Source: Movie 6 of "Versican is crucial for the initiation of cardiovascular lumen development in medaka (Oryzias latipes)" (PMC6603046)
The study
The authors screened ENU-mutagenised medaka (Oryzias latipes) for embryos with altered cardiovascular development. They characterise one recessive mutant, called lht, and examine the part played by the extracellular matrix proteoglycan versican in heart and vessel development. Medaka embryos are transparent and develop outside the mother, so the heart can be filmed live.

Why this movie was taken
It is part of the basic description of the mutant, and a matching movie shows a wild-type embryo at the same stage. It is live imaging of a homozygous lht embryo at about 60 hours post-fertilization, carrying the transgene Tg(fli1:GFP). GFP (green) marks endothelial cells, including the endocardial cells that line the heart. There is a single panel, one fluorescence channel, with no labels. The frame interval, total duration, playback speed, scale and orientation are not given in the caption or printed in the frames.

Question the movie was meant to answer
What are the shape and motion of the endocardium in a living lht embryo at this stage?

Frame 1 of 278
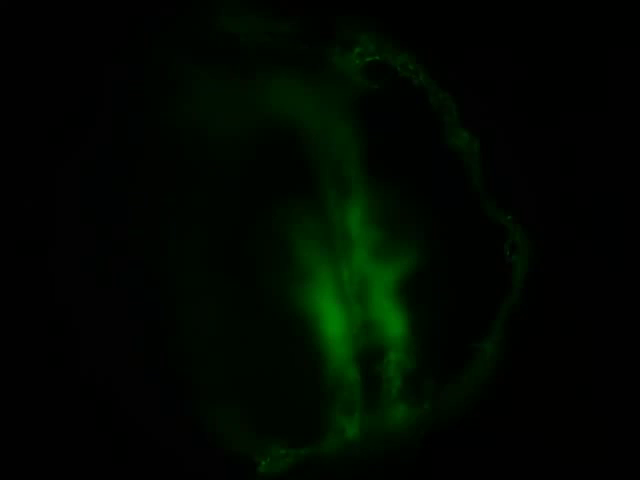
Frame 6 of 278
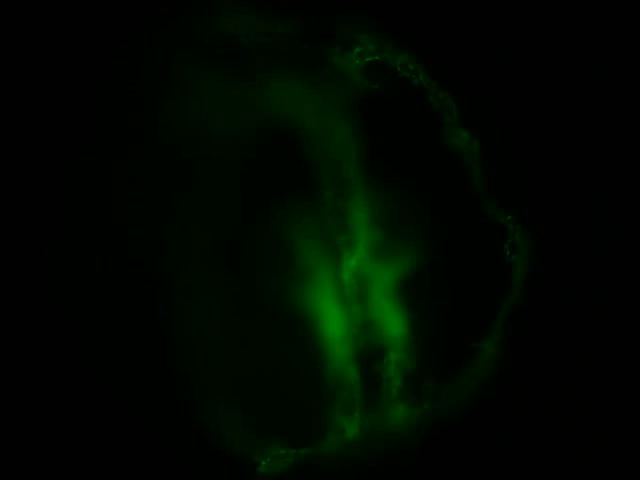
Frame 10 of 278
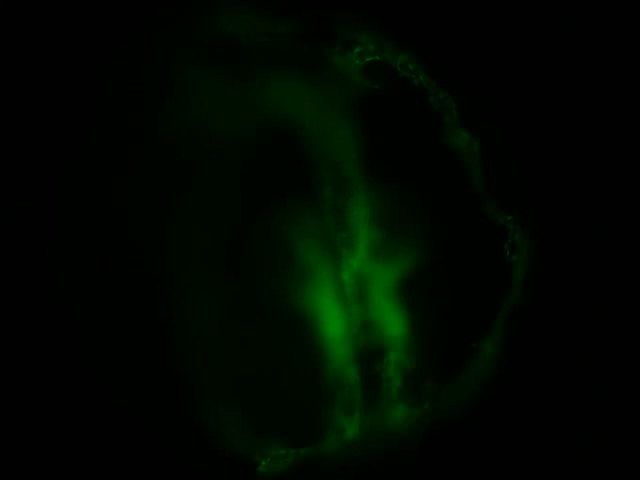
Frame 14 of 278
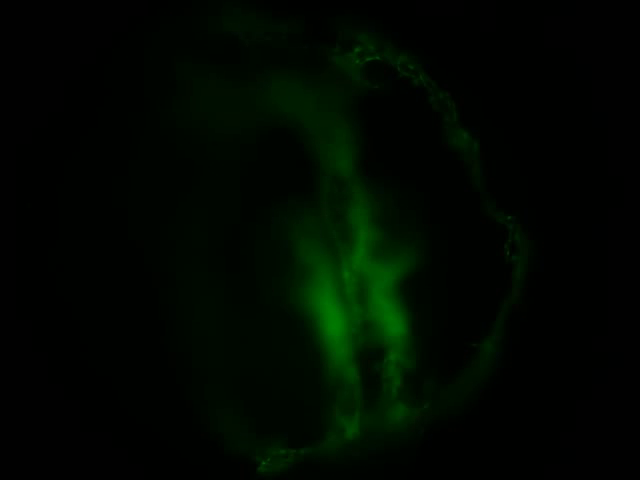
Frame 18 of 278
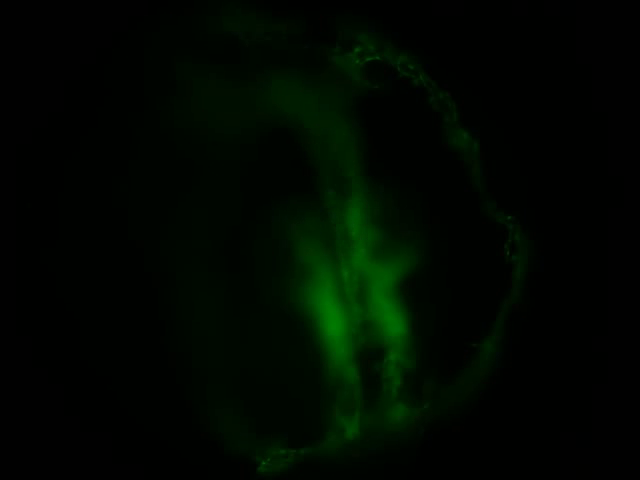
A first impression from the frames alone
The downstream segment stays contracted several times longer than the upstream segment, although no ballooned chamber is visible. In the kymograph the constriction is a thin streak upstream, occupying each point for only about two frames. It ends abruptly at the same place in every beat, where a broad bright block lasting roughly eight to ten frames begins. A uniform peristaltic tube should hold each point closed for a similar time. In zebrafish, ventricular action potentials last longer than atrial ones, so the lht heart may keep atrial and ventricular functional identities while its lining fails to take chamber form. That would separate electrical or contractile patterning from shaping. The notes record the lingering fold but explain it as a backflow barrier or an atrioventricular delay, not as a regional difference in contraction duration. Caution: downstream the line may run along a fold lying in depth, and GFP brightness is not a direct measure of contraction.

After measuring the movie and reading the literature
Mutant heart tube's far end stays shut longer
In the one mutant fish embryo that could be measured, each heartbeat pinches the near part of the tube-shaped heart only briefly but leaves the visible far, narrow end shut for almost half the beat; whether the muscle there contracts longer or the narrow end merely refills slowly is untested.

The cause of this pattern could not be tested: no voltage, calcium or depth data exist here, and no second lht embryo could be measured. What follows is one embryo.

In the lht mutant the heart remains a tube and beats as a travelling constriction. The first reader saw that it is brief upstream and lingers downstream, and proposed that atrial and ventricular function survive without chamber shape.

The difference is real. Almost every exposure is stored twice, so a beat of about 17.5 file frames holds about nine exposures. All 15 closed runs at y=190-200 last 2 or 4 file frames, the sampling floor; all 16 at y=260 last 6-9. The lumen is shut 12-15% of the time upstream and 42-46% at y=260-270. Single frames and phase averages show the walls meeting and slowly separating.

Two details change. The switch is not abrupt: duration climbs through 3, 4, 5 and 7.5 frames over about 35 pixels while the tube narrows. And closing does not stop; its onset keeps moving downstream. Reopening lags, from upstream down. Beyond y of about 275 the tube is lost among bright, static bands.

The one wild-type movie helps only partly. Atrial closure lasts 4-6 frames, lengthening within the atrium itself; one ventricular site holds for 9 of about 21.5 frames, another for 6. The order is similar, but a gradient need not mark a chamber switch.

The source paper shows adjacent amhc and vmhc domains in the lht tube and says chamber-specific differentiation is unaltered. In zebrafish, distinct atrial and ventricular voltage waveforms exist in a peristaltic tube without a morphological boundary. Retained regional contraction timing is therefore my leading inference, at 0.40, and would be an expected consequence of known patterning.

Slow refilling of a narrow, jelly-free end with a constricted outlet is nearly as likely, at 0.35: it predicts the graded, reopening-limited delay. Slower relaxation than contraction, with differing opening rates at neighbouring sites, is known in mouse tubular hearts. Turning of the tube in depth takes 0.20, as the background climbs just where the block starts. The marker labels lining rather than muscle, and the molecular boundary cannot be placed on this movie.

In what I read, the source does not report regional timing, but it does report the molecular basis. What is new is a set of closure times from one mutant heart: a modest new case of a known kind. Voltage or calcium imaging with contraction uncoupled would separate muscle timing from refilling.

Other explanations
1. Slow passive reopening of a narrow, jelly-free distal end with a constricted outlet (0.35). For: closing keeps pace while reopening lags and runs from upstream down; duration rises as width falls. The paper shows almost no distal lumen, no cardiac jelly and a constricted outflow; injected beads pool in the heart tube (Fig. S6 legend). Against: the wide WT ventricle also holds longer than the atrium at one of two sites. Flow cannot be seen here, so untested.

2. Optical effect: the tube turns in depth or shifts focus beneath the bright head bands (0.20). For: the background climbs just where the block begins. Against: walls meet and separate at y=235-270 in single frames and phase averages; the bands hardly move (SD map). Depth was not imaged, so not excluded.

3. Codec, frame repetition or bleaching (0.05). Pair repetition sets the two-frame upstream width but cannot make an 8-frame closure; the effect recurs in every beat.

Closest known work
Nearest opened: PMC4161048 (passages). The zebrafish tube at 36 hpf has distinct atrial and ventricular voltage waveforms with peristaltic propagation and no morphological boundary. Same principle; it is a normal zebrafish heart and voltage/calcium, not wall closure in a mutant.

PMC6603046 (source, opened): same mutant; molecular chamber regions kept without looping.

PMC7403774 (passages): mouse tubular heart; relaxation slower than contraction, with different opening rates at neighbouring sites. Supports the mechanical rival.

Not opened: PMC2430899, calcium mapping of zebrafish conduction stages, likely relevant; PMC11346936, medaka heart flow from 3 dpf.

What is left as new: only the measured regional closure times in one lht embryo.

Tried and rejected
WT ventricle left-edge tracker: too noisy (49 runs for about 29 beats), not used. A third WT ventricular site was also noisy (42-45 runs), not used. Dark-lumen measure fails at y=275 and is weak at 280. Movie 5 kymographs were under-sampled. A fixed-boundary delay as the main cause was rejected within the visible range, because onset lag increases steadily. "Backflow barrier" cannot be tested, as no blood cells mark flow.

